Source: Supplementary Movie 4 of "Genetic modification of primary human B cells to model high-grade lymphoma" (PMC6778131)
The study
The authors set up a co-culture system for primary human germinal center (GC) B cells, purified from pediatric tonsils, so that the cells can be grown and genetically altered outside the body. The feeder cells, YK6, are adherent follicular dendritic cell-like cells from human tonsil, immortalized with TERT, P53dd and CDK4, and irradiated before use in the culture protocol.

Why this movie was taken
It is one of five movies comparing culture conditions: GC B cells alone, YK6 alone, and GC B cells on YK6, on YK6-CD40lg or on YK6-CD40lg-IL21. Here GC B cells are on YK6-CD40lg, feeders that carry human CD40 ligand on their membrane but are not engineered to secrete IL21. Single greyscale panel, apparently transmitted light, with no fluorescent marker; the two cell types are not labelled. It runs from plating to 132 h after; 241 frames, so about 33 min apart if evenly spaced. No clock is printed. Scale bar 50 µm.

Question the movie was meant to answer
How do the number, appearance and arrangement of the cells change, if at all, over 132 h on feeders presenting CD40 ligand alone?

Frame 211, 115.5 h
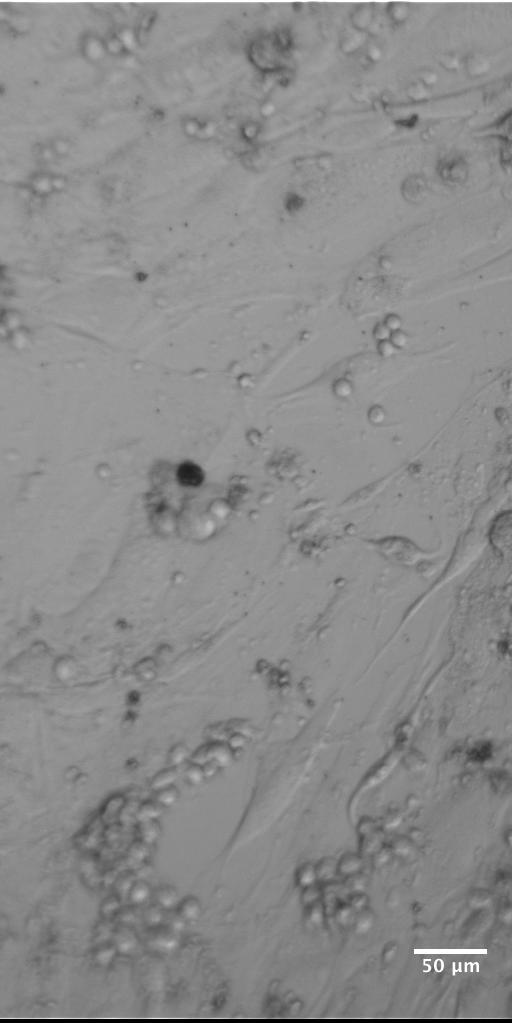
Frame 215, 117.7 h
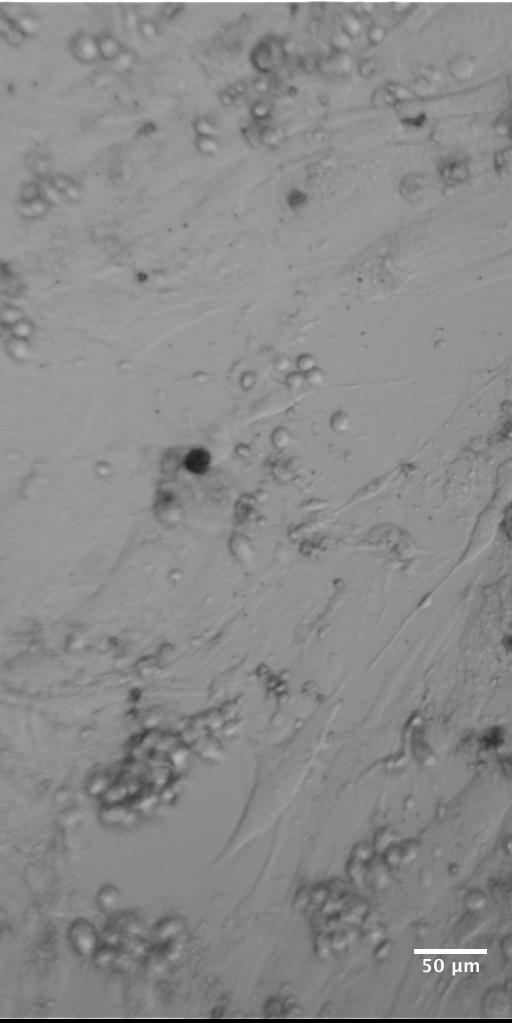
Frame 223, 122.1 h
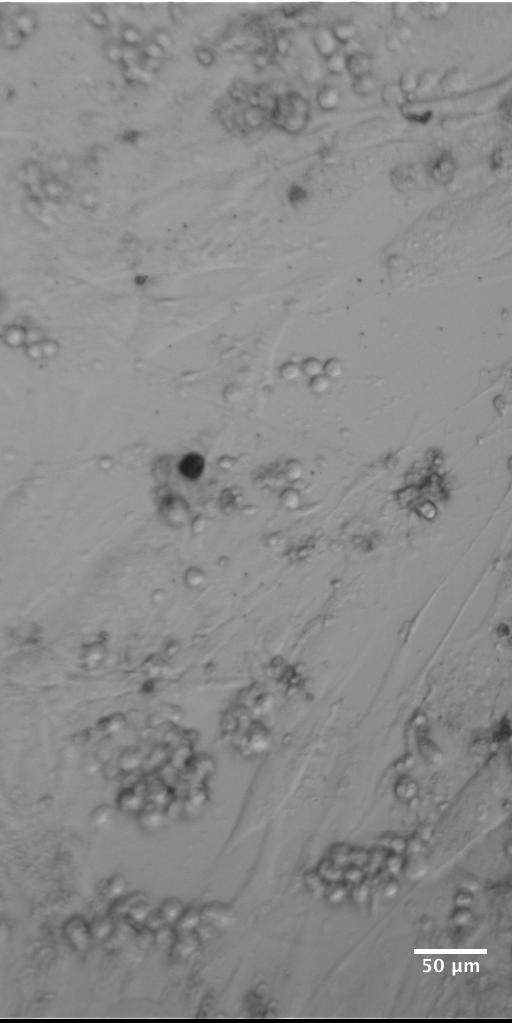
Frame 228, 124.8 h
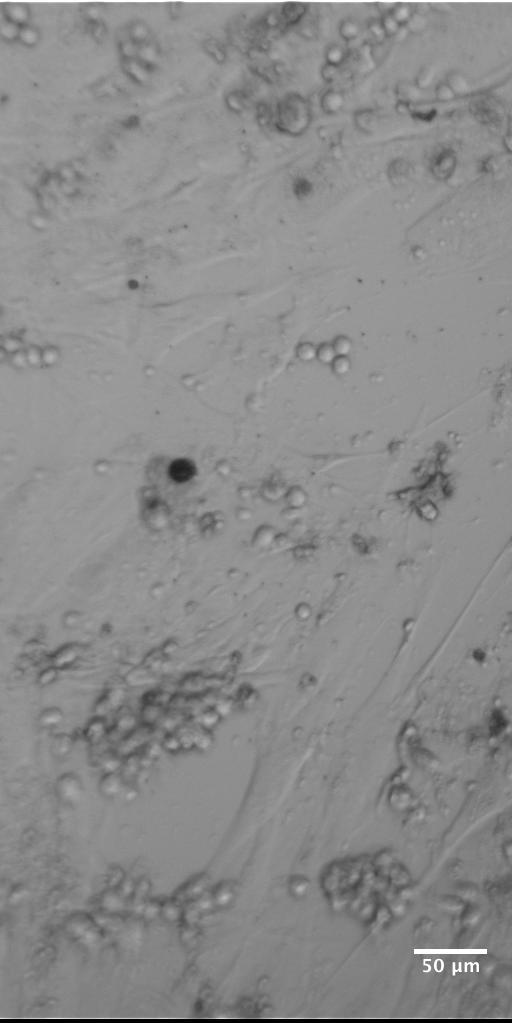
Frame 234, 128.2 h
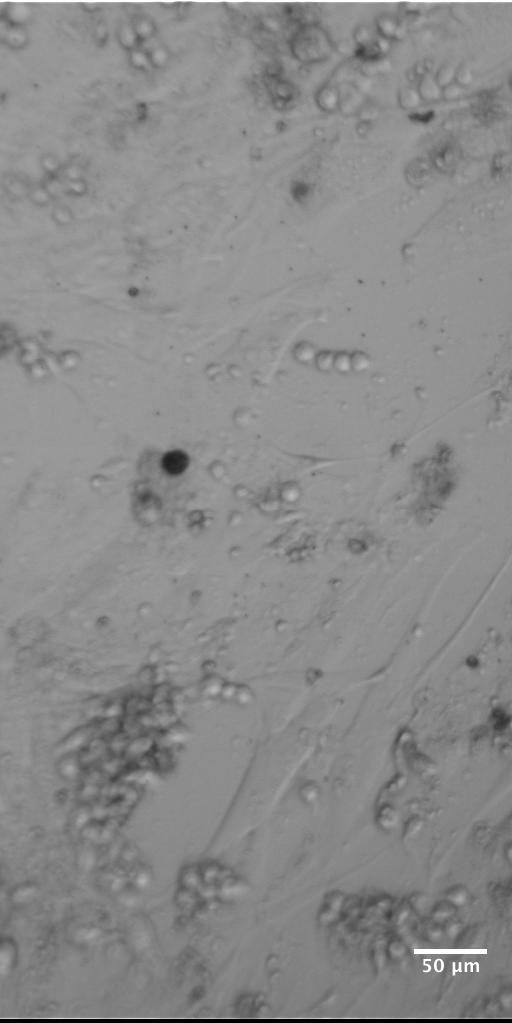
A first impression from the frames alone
The smooth bare patch lies where the B-cell aggregate had been sitting, and the feeders do not refill it. Seen: the main aggregate occupies roughly this ground from about 98 to 113 h. When it draws out into a crescent at 115.5 h, a smooth, feature-poor area with a curved feeder edge lies where it sat, allowing for field shifts of about 20 µm. The patch remains open to 132 h while the aggregate works along its rim and moves off over more than 100 µm. Inference: the aggregate may have pushed aside, undermined or stripped the feeders beneath it, making a hole it then had to leave. A pre-existing gap merely hidden by the aggregate is the main alternative. The notes treat the patch as a guide for the B cells, not as something they may have made.

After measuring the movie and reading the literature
Feeder gap opens beside a B-cell clump
A smooth gap does open in the feeder layer where one clump of B cells had been sitting, but most gaps in this movie open away from clumps and feeders filmed with no B cells open even more of them, so there is no need to suppose that the clump made it.

What cannot be tested comes first. There is no feeder label, no movie of CD40-ligand feeders without B cells, and one field per condition, so what made this gap is not shown.

What is seen is one site. Between 113 and 118 h a smooth, sharp-rimmed patch grows from about 200 to 3700 µm². Its texture (0.44-0.50) approaches cell-free substrate (0.31-0.40) and is far below typical feeder cover. Of its area, 85% lay under B-cell clumps at 112.8 h and 94% at some time in the preceding six hours. It begins as a sliver at the clump's edge rather than its centre.

Two points alter the first reader's account. A smaller gap (769 µm²) opened beside the same clump at 104 h and was textured again within hours, probably re-covered by thin feeder processes. And the later patch, though open to the end, shifts upward while its lower part becomes textured. 'The feeders do not refill it' is therefore too strong.

Is the clump needed? An automatic count of smooth areas appearing found 11 in this movie. Two lie mainly on ground a clump had just occupied, and these two are one site; one more lies partly there, one slightly, and 7 of 11 not at all. Feeders filmed with no B cells gave 27. One of those, checked by eye, opens with the same curved rim at 104-108 h, and patches there reach 3000-6000 µm². Gap onsets occur in 3 of 3 other feeder movies. The counts are not rates: feeder density was not matched and the detector missed the 104 h gap.

Some measurements favour the clump. At this site, 2 of 2 gaps opened where it had just been (81-90% occupied at f185-187 before the first), and the late extension again follows its ground. The chance overlap test gives p about 0.01, but the site was chosen after seeing it. Against a simple hidden gap, the ground was textured before and between, though part may have been open.

The source paper does not mention gaps; Fig. 1b shows open ground between YK6 cells, and Supplementary Fig. 1 shows no such event. The nearest opened paper reports stromal feeders detaching under leukemia cells (PMC12274628); spheroids clear mesothelium in another (PMC12110144). What is left as new is small: one normal B-cell clump keeping to the rim of a moving feeder gap.

I judge ordinary feeder remodelling most likely (about 60%), clump-driven opening possible (about 25%). Labelled CD40-ligand feeders, filmed with and without B cells, would decide.

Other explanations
(a) The clump displaced, loosened or contracted the feeders, about 25%. For: 2 of 2 gaps at this site, plus the late extension, follow clump ground. Against: 27 onsets with no B cells, 9 of 11 here not mainly on clump ground; onset at the edge; one clump in one movie.
(b) An old gap merely hidden by the clump, about 10%. For: open ground beside the clump at f190-194, 9 h earlier. Against: uncovered footprint textured at f150-175 (median 1.4-2.1, some of it debris) and mostly 1.2-1.65 at f195-206; only 11-34% of uncovered pixels were smooth at f191-206, so part may have been open.
(c) Thin flat feeder lamella rather than bare substrate, about 5%. For: patch 0.44-0.50 is slightly rougher than cell-free substrate (0.31-0.40), dotted with bumps. Against: best boxes 0.21-0.37.
(d) Focus or splice artefact, <1%: rim sharp for 30+ frames.

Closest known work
Nearest, PMC12274628 (opened, passages): adding leukemia cells often detaches mesenchymal stromal feeders (27.8% of experiments), reduced by conditioned medium. Same: lymphoid cells on stromal feeders, loss of cover. Differs: leukemia samples, drug-screen wells, no single clump followed.
PMC12110144 (opened, passages): endometriosis and OVCAR8 spheroids push apart a mesothelial monolayer in 24 h and spread into the gap. Same: aggregate with a hole at its seat. Differs: epithelial spheroids occupy the hole; here B cells stay on its rim.
PMC11057410 (opened, passages): myeloma cells on stromal cells, time-lapse of aggregation and detachment of the myeloma cells; no feeder hole in passages read.
PMC2276016 (opened, passages): tonsil FDC-like stroma with B cells; no hole in passages read.
PMC9355877 (listing only): lymph-node fibroblast mechanics; a lead.
LEFT AS NEW: only that one normal GC B-cell clump sat at a moving feeder gap and kept to its rim; no cause shown.

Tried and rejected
Whole-field registration: rejected, landmarks move differently. Single-threshold area: noisy when B cells cross, so box and footprint measures were added. Overlap test (p about 0.01): descriptive only, site picked afterwards. First draft said gaps recur in 1 of 3 feeder movies; the event count corrected this to 3 of 3. The event detector misses the brief f190 gap, may count one gap more than once (f225 here), flags debris as 'aggregate' in YK6 alone, and was not tuned against hand counts; feeder density was not matched, so 27 against 11 is not a rate comparison. Old hidden gap: disfavoured, not excluded. 'Feeders never refill': doubtful after the f190-194 gap.

